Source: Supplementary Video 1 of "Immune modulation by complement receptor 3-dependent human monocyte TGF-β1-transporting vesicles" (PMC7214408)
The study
The authors ask whether human blood monocytes respond to the fungus Candida albicans through extracellular vesicles, and what such vesicles carry and do to other cells.

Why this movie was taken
It is a label-free, live view accompanying their confocal imaging. Monocytes and C. albicans opsonized with human serum (MOI 1:1) were injected into the flow cell of a NanoSight NS300. After the monocytes attached, scattered light was recorded; the methods state 10 min of recording, but how file time maps to real time is not stated. White is scattered light, not a fluorescent marker. It is a single panel with NTA 3.2 software graphics on top: crosses, short track lines and numbers from particle tracking, a blue curve of concentration (particles/ml, E6) against diameter (nm), a "HIGH NOISE!" warning and a frame counter. The axes belong to the curve, not to image distances; there is no scale bar. No label says which bright objects are monocytes or fungus.

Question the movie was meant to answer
Does anything vesicle-like change in or around monocytes in the presence of opsonized C. albicans, and if so, how and when?

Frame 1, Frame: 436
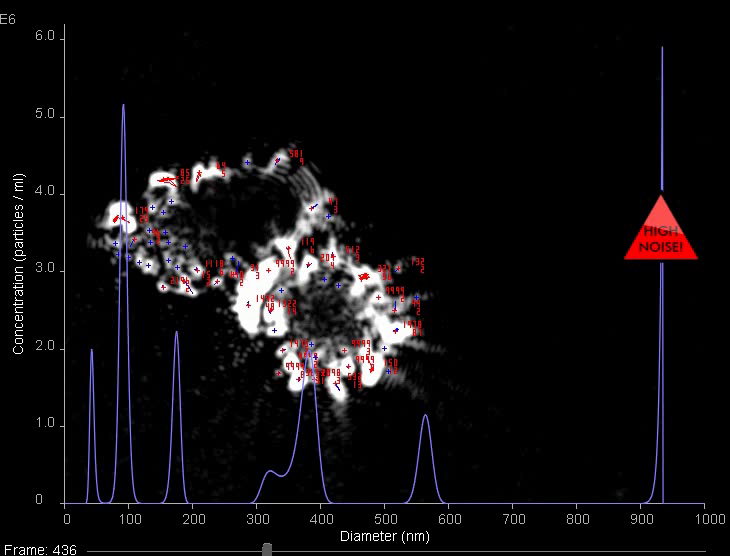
Human blood monocytes have settled in the flow cell with serum-opsonized Candida albicans, roughly one fungus per cell. From other work, serum coats the yeast with complement fragments and antibody. Monocytes bind these through complement receptor 3 and Fc receptors, alongside lectins that recognise β-glucan and mannan, and binding triggers phagocytosis, cytokine release and often vesicle output. Vesicles either bud from the plasma membrane or leave as exosomes when multivesicular bodies fuse with it. The experiment asks whether fungal contact drives such release, and whether it can be seen live.

At this point two large, rounded bodies lie pressed together, each with a strongly scattering, knobbly rim around a darker centre. They are probably two attached monocytes, or one monocyte against a fungal cell or cluster; without a label or scale I cannot decide. The rim knobs could be membrane ruffles, blebs, granules or surface-bound particles. The lower body has a finely granular interior, perhaps organelles.

The surrounding medium is nearly empty, so no clear cloud of released vesicles is visible yet. Nearly all tracked spots sit on the cells, so the size curve, flagged for noise, largely reflects cell structures and cannot be read as a vesicle census.

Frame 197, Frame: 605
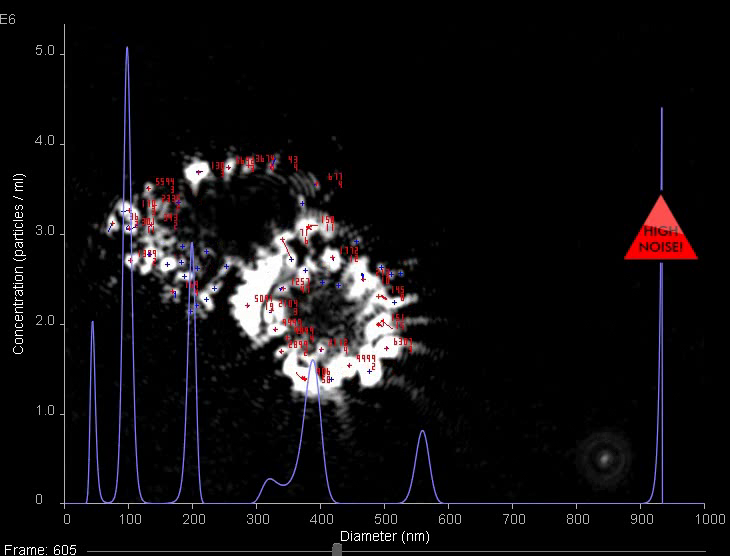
Both bodies stay attached and pressed together with their dark centres intact, and I see no burst of vesicles leaving either one. Their edges are restless, though: the scattering knobs on the upper body's rim repeatedly brighten, fade and rearrange, while the broad patch on the lower body's flank nearest its neighbour persists. Moving granules or bound particles jostling at the surface could each produce this. A knob swells at the contact between the bodies late in the interval and is already dimmer now, so I would not call it budding or uptake.

Two free particles have appeared in the medium. One wanders far from both cells while its ringed halo brightens and fades, as expected for Brownian motion in and out of focus. The other shows up late as a small ringed spot just off the upper body's edge, above the contact, and flickers in and out of view there. It is already clear of the rim when first seen, so although it is the closest candidate yet for a vesicle leaving a cell, either particle could equally be a serum aggregate or debris. Neither is evidence of fungus-induced release.

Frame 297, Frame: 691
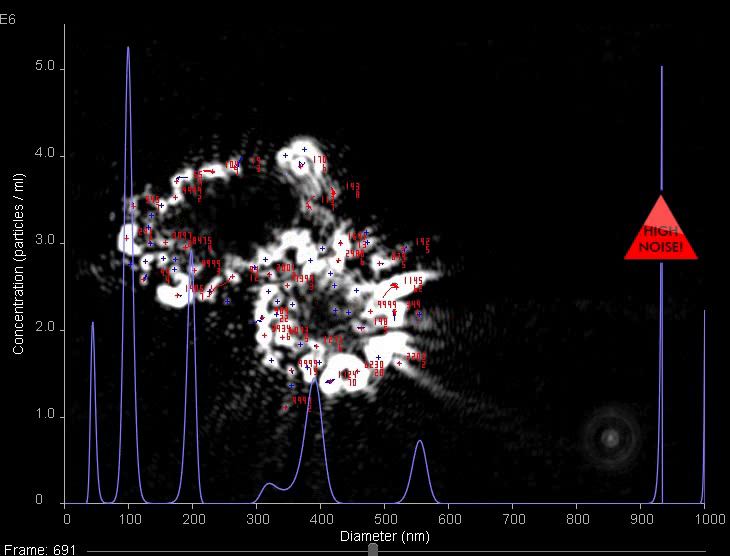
The lower body changes abruptly: within about three recorded frames its scattering rises by about a quarter, its outline pattern shifts, and streaks spread from the flank away from its neighbour. The brightening then subsides while the broad patch facing the neighbour breaks into small granules. The upper body does not brighten with it, so illumination or focus of the whole field did not change. A jump this sudden is too fast for cytoskeletal remodelling and looks more like a small tilt or slip of this body, after which its granules settle into a new view, though I cannot prove that.

The free particle beside the upper body drifts outward, brightens into a large ringed halo, then turns back. It is then no longer seen on its own, and a ringed knob sits on the same part of the rim, so it probably returned and touched or bound there. I did not see it bud; a particle already in the medium could have diffused into focus beside the cell. Both bodies remain attached with dark centres, and the distant particle still wanders, so there is no general release.

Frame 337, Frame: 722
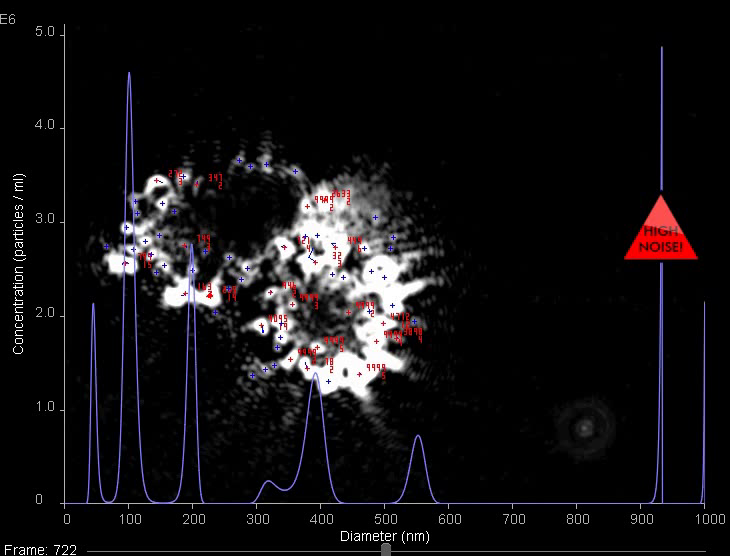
Activity now concentrates where the two bodies touch. Material at the contact gathers into a nearly continuous, strongly scattering mass, then opens into ringed and mottled structures, while scattering spreads along the adjoining flank of the lower body. If this is a monocyte meeting its target, granule traffic toward the contact would be plausible. The group recorded later vesicle counts on this instrument at 24 frames per second (PMC8822622); at that rate this change takes little more than a second, fast for actin-driven ruffling, so rotation, a focus change or loosely held particles jostling are at least as likely.

A diffuse haze also appears outside this junction, where the medium had been empty, and is still there now. It could be a thin membrane fold, out-of-focus scatter from the brightened contact, or a crowd of small vesicles held near the surface. No discrete particle separates from it, so I would call it a candidate site of release rather than release itself.

The rim knob where the second particle seemed to dock dims and returns strongly several times, then is gone by the end. A particle hovering at the rim and bobbing through focus would do this, so lasting binding is not shown. The distant particle dims, probably drifting out of focus.

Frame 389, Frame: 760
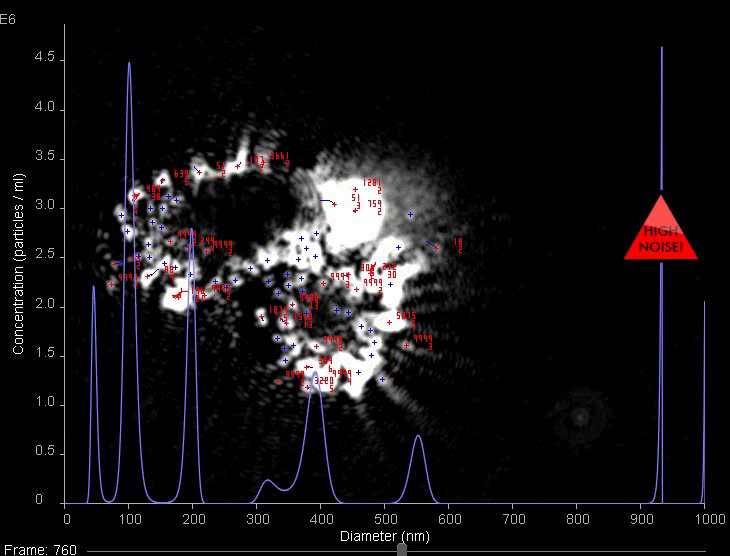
The contact site has built one large bulge of strongly scattering material. The mottled structures between the two bodies merge into a solid mass, which first stretches up the adjoining flank of the upper body, then rounds up and shifts outward, ending as a broad lobe beside that body's dark centre. A membrane bleb packed with granules would have this shape, but blebs usually take 10–30 s to expand (PMC4632591), and at about 24 frames per second this lobe forms in under two seconds. A fungal cell or particle cluster rolling along the surface into focus, or a crowd of small particles collecting there, fits the speed better. The signal is saturated, so its interior cannot tell these apart, and I cannot call it phagocytosis.

The haze persists and now fans out farther beyond the lobe. It was already present before the lobe became so bright, so glare alone is unlikely to explain it; a thin, out-of-focus membrane or a dense crowd of unresolved vesicles remains possible. No discrete particle is seen leaving it.

Meanwhile, the lower body's outer flank breaks into smaller patches, perhaps from internal rearrangement or rotation. The distant particle stays faint, so general release is still not evident.

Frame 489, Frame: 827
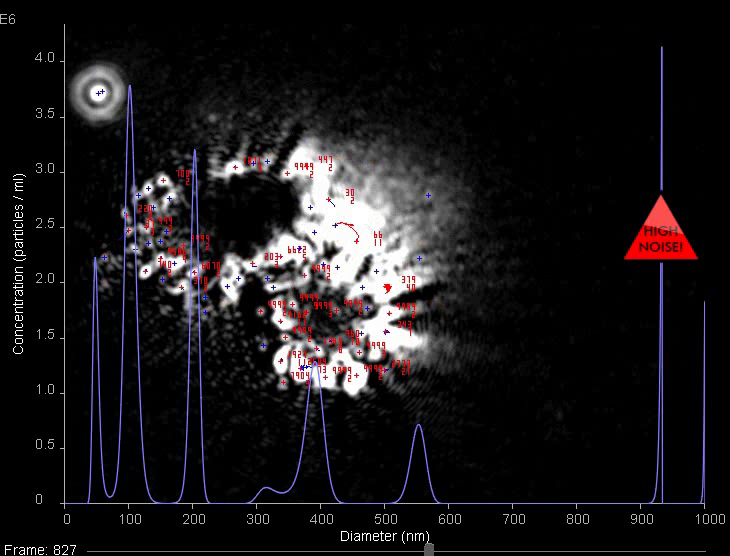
The contact-side bulge opens out instead of pinching off. The compact lobe first swells, then loosens into a broad, uneven band running from the junction up the upper body's flank to its top edge. This weakens the idea of a single rolling fungal cell or particle cluster and fits better with many small scatterers, granules or loosely held particles, spreading along the edge; rotation or refocusing could still contribute. At about 24 frames per second the change takes roughly three seconds, still quick for a bleb. The haze spreads with it, reaching farther into the medium and faintly over the upper body. It could be a dense crowd of unresolved vesicles, but brighter scatter from the band would also extend it, and no discrete particle leaves it.

A new free particle comes into focus near the upper body's opposite flank. It is faint and already separate from the rim when first seen, then sharpens and hovers nearby; its displacement grows with time as free diffusion predicts, so it probably diffused in, and I see no budding. The distant particle brightens twice and then disappears, probably out of focus. Meanwhile, a large knob on the upper body's lower rim breaks into small ones, and both bodies remain attached.

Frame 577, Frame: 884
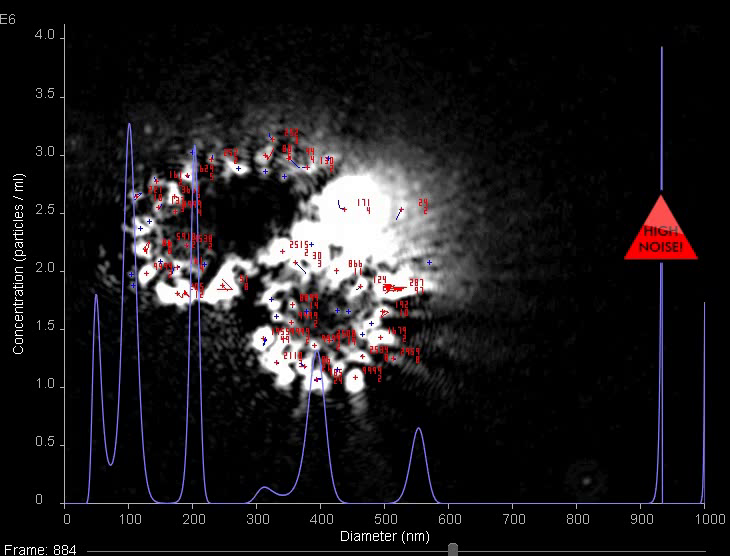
The upper body takes its contact-side bulge apart and rebuilds it, so this is reversible rather than one-way shedding. The band on its flank first loses its upper portion, leaving a thin, mottled edge and a bright mass at the junction. Scattering then climbs from the junction again and rounds into a compact, saturated lobe. At about 24 frames per second the whole sequence takes two to three seconds, whereas a bleb needs one to two minutes to retract (PMC4632591), so mobile granules or particles gathering and scattering at the edge fit better than repeated blebbing. One spot on the lower body's edge stays in place throughout, tracked continuously, which argues against the whole pair rotating or refocusing; the upper body alone still could.

The haze does not dip while the flank is dim and is brighter by the end, so lobe glare is unlikely to be its only source. Unresolved vesicles or thin membrane remain possible, but no discrete particle leaves.

The upper body's lower rim also gathers, disperses and regathers scattering material. The nearby free particle drifts to the edge of view, is lost, returns briefly and is gone by the end, while another faintly enters focus far from both bodies, giving no evidence of cellular origin.

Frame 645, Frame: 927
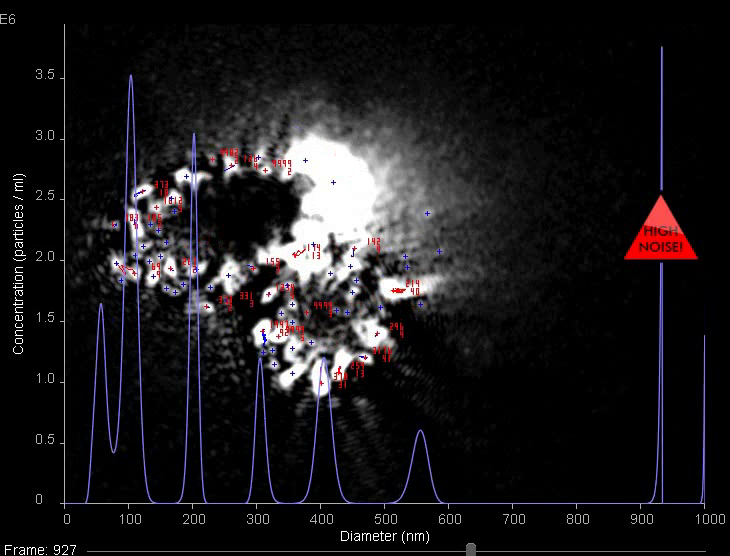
The upper body's bulge moves around its edge rather than coming off it. The saturated lobe first slumps back toward the junction and fuses with the material there, then scattering climbs the flank again and ends at the top edge, curling over the dark centre. This second climb takes only about a second at 24 frames per second, so a wave of actomyosin contraction or a travelling bleb is hard to fit. A mobile crowd of granules or particles shifting along the edge, or a focal shift of this body, is more plausible, but that is a guess. The tracked spot on the lower body's edge again holds its place, so the pair is not simply turning.

The haze reaches farther into the medium and over the top of the upper body. Close to the flank it is slightly weaker than before although the lobe has grown, so it is not just following the lobe's glare; it is becoming wider instead. A spreading cloud of unresolved vesicles would look like this, but no discrete particle separates.

The upper body's lower rim, opposite the lobe's climb, breaks from large clumps into small granules. The distant free particle fades out early, leaving no clear free particles by the end.

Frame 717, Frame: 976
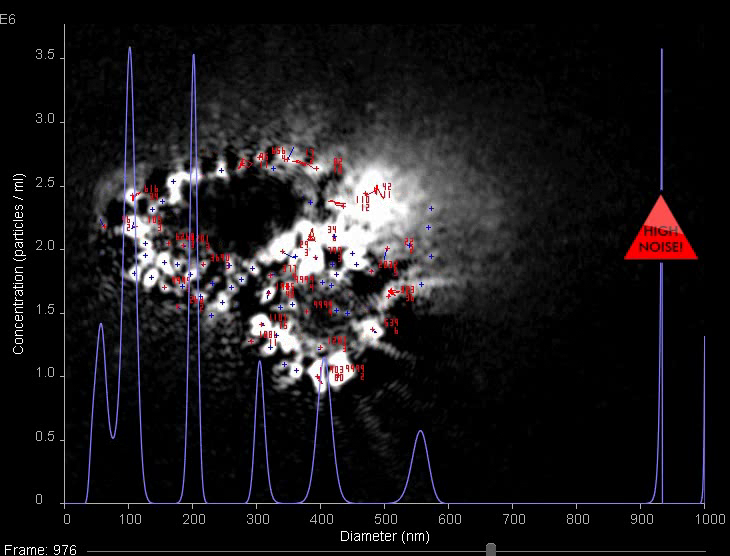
The upper body's bulge comes apart again, but this time the material seems to loosen outward rather than slump back to the junction. The lobe first hollows next to the dark centre, then withdraws from the top edge and breaks into mottled patches. By the end a soft, diffuse glow lies outside a thin, granular flank. Dispersal of densely packed granules or vesicles would explain this, as would this part of the surface moving out of the focal plane.

The haze grows while the saturated lobe shrinks to less than half, both near the flank and farther out, which makes glare from the lobe an unlikely sole source. Dense unresolved vesicles remain a real candidate, but I can follow no discrete particle out of it. A compact knob briefly stands alone on the top edge, then is lost without visible detachment.

The upper body's lower rim gathers more ringed granules, while the lower body's tracked edge spot stays in place, so the pair is not simply turning.

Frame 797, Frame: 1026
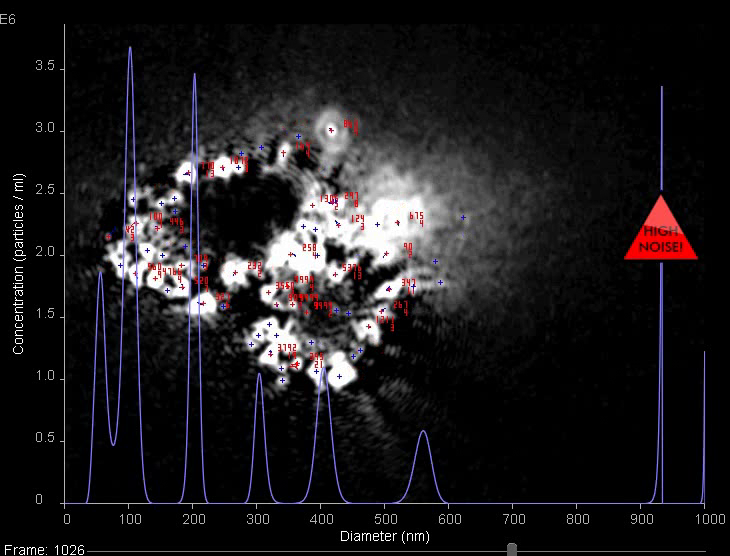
A free particle comes into view just beyond the upper body's top edge at the end of this interval, but it more likely drifted into focus than pinched off. It first shows as a faint, blurred ring already clear of the edge, then sharpens into a bright ringed disc, as a particle rising toward the focal plane would. A knob comes and goes on the same edge throughout and is still there while the ring is outside, so the knob need not have become the particle. A vesicle released out of view remains possible, as does a serum aggregate.

The upper body's bulge fills to the top edge, loosens and partly refills, ending displaced outward behind a mottled flank. This again looks like scatterers gathering and dispersing within a second or two rather than one-way shedding. The haze keeps growing through the dim phase and reaches farther into the medium, so its source is at least partly independent of the bulge and unresolved vesicles stay plausible.

The upper body's lower rim gathers granules into larger clumps, while the lower body's edge spot holds its place.

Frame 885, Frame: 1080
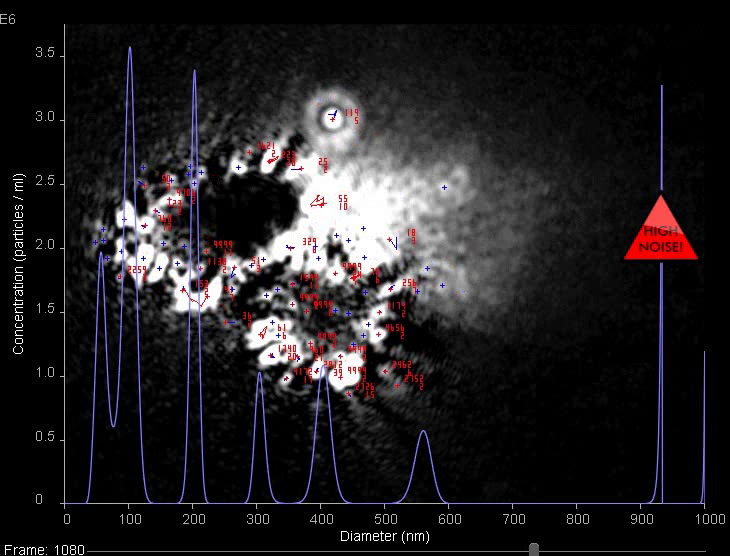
The upper body refills its contact-side bulge and this time largely holds it. Scattering spreads from the junction to the top edge, saturates beside the dark centre and stays there, unlike the quicker fill-and-empty phases before. Packing of granules or captured particles toward the contact would fit, though a focal shift of this body could contribute. By the end the bulge's outer border breaks into a mottled fringe reaching into the haze, which is itself still brightening. The fringe could be membrane folds or crowded vesicles, but the texture may be interference, and no discrete particle separates.

The free particle beyond the top edge persists. It moves outward, swells into a saturated disc, fades to a ring, then brightens again while drifting back, staying close to the cell throughout. Slow diffusion of a large particle or a loose tether could explain this. Its strong scatter may suggest something larger than a typical exosome, perhaps a large vesicle or aggregate. A knob again occupies the top edge while the particle is free, so the two are separate objects now.

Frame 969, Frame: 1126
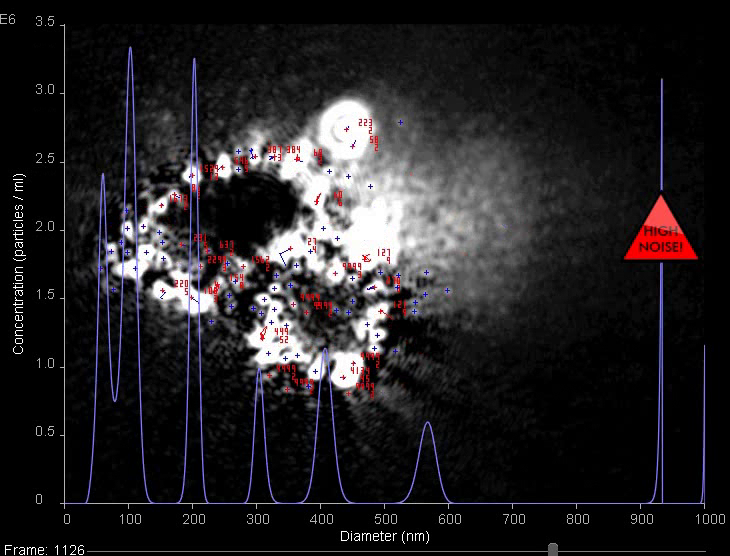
The free particle beside the upper body has come back to it. It first fades to a ring, then brightens into a saturated disc and drifts inward until it touches the bulge's top edge. Return by diffusion, capture by surface receptors or recoil on a tether could each explain this. Contact may also be only apparent, since the particle could lie above or below the edge. It still reads as a separate, ringed object, so I see no fusion or uptake, and its return adds nothing to the case for release.

The upper body's bulge briefly splits, refills, then hollows beside the dark centre, leaving a mottled flank and a bright mass displaced outward. The sustained fill was therefore a longer phase of the same irregular filling and emptying. The haze fans farther out as the bulge hollows, and its texture reshuffles from one sampled frame to the next while the lower body's granules keep their pattern. That suggests small, freely moving scatterers in the haze, keeping unresolved vesicles plausible, but I can follow no particle from the cell into it. A spot on the lower body's edge stays tracked in place until late, so the pair is not simply turning.

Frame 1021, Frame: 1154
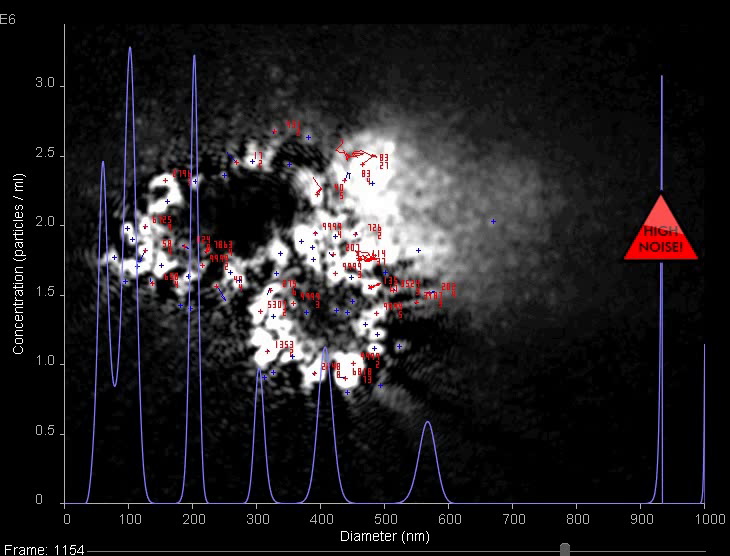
The free particle settles at the upper body's top edge and briefly loses its outline in a smooth, saturated lobe. Its ring then shows again within the top of that lobe and stays recognisable, and one continuous track follows it as it shifts along the edge. It is therefore held at or hovering over the surface rather than absorbed. Capture by surface receptors would fit, but overlap above or below the bulge would look the same, so I cannot call it binding, fusion or uptake. Another faint ringed particle comes into focus just beyond it for part of the interval.

The lobe then breaks into mottled patches and scattering refills farther from the dark centre, ending as a broad mass behind a hollowed flank, another round of the same irregular filling and emptying. The haze beyond it is about as bright and broad as it has been, and finely speckled, as crowded, unresolved vesicles might appear, though interference could add texture and no particle can be followed out.

Late on, the clump on the upper body's lower rim disperses into small granules. Spots at the junction and on the lower body's edge are tracked in place by the end, so rotation of the pair does not explain these changes.

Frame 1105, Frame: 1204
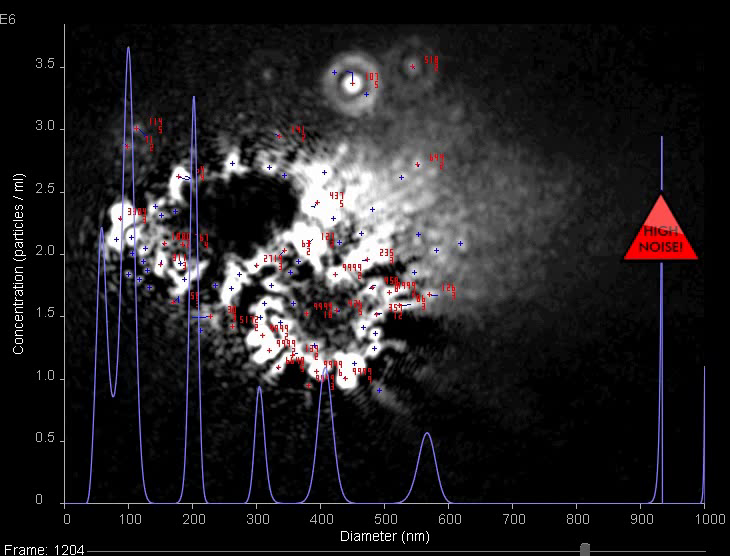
The free particle leaves the upper body's bulge again, so its stay was reversible and engulfment is unlikely. Its ring sharpens at the bulge's top edge, fades and returns, then separates beyond it, moves outward while brightening, and hovers nearby. Tracks from the held phase and the departing phase are separated only by short gaps at the same spot, so it is probably the same particle diffusing off or a weak contact breaking, rather than a newly shed vesicle. By the end, a second, fainter ringed particle lies beyond it, probably having drifted into focus, since I do not see it leave the cell.

The upper body meanwhile refills its bulge to the top edge, then loosens it into mottled patches. A spot at the junction, and later one on the inner flank, jiggle in place until both tracks are lost at the end, so rotation of this body is unlikely to drive most of the change.

The haze has stopped growing. It stays broad but begins to fade, first and most near the flank, whether the bulge is filling or loosening. If it is a vesicle cloud, supply from the cell is now slower than its dilution into the medium; scatterers leaving the focal plane could look the same.

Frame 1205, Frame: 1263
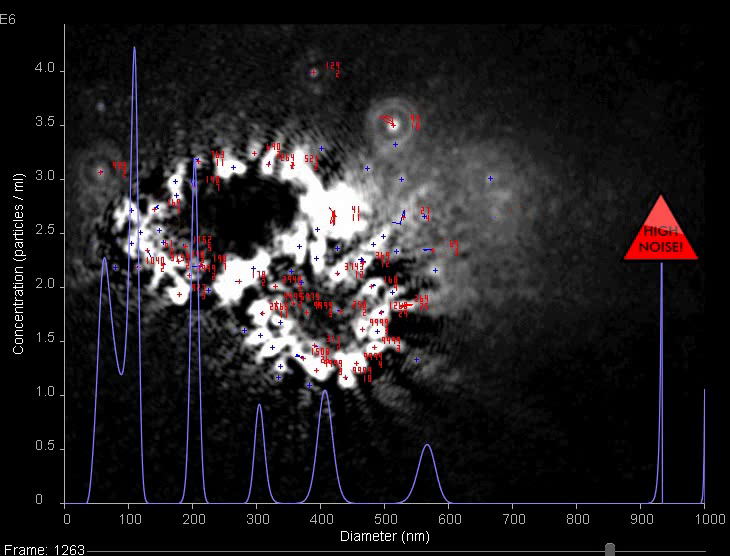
The upper body's bulge runs through the same irregular course: the loose band fills to the top edge, loosens, refills more broadly, then shrinks to a compact lobe beside the dark centre. A knob on its top edge jiggles in place through the first refill before its track is lost, so rotation is unlikely to explain that phase. The fillings follow one another within about a second at 24 frames per second, which fits mobile granules or particles better than membrane ruffles. A clump also builds and stays on its lower rim near the contact, perhaps gathered granules.

The large free particle drifts farther from the cell and then vanishes, which argues against a permanent tether; it probably left focus, and the faint spot later seen at nearly the same place could be it. The fainter particle moves closer to the cell instead, and another hovers off the opposite flank. Such mixed directions fit diffusion rather than directed release.

The haze keeps dimming near the flank and turns patchy there although the lobe remains saturated, while its outer part hardly changes. It therefore does not simply follow lobe brightness. Vesicles dispersing or thin membrane leaving focus could each explain this; no particle is seen shed.

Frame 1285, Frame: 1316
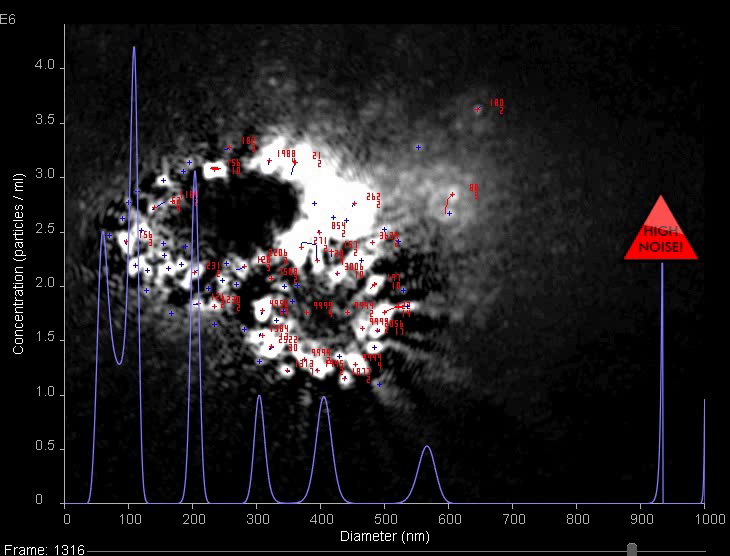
The haze beside the upper body now resolves in part into discrete particles. As its outer part dims, several small ringed spots come into focus inside it, at its edge and beside the lower body's flank, and some can be tracked for more than ten recorded frames while they jitter and drift. This is the first direct sign that the haze contains separate particles. Vesicles would fit, but serum aggregates or debris are not excluded, and none is seen leaving a cell. A soft patch just outside the bulge brightens late, while the farther haze goes on fading.

The upper body refills its bulge and holds it. The compact lobe grows from the dark centre's side up to the top edge, then spreads along that edge, taking in short finger-like ridges there, and stays saturated. Packed granules or particles fit, though the ridges could be interference. A top-edge knob and, for much of the interval, a junction spot keep their places, so whole-body rotation is unlikely.

The clump on the upper body's lower rim shrinks late into small granules, so it was not stable. The ringed particle beyond the bulge drifts away and fades; the one above approaches, turns back and blurs, as diffusion predicts.

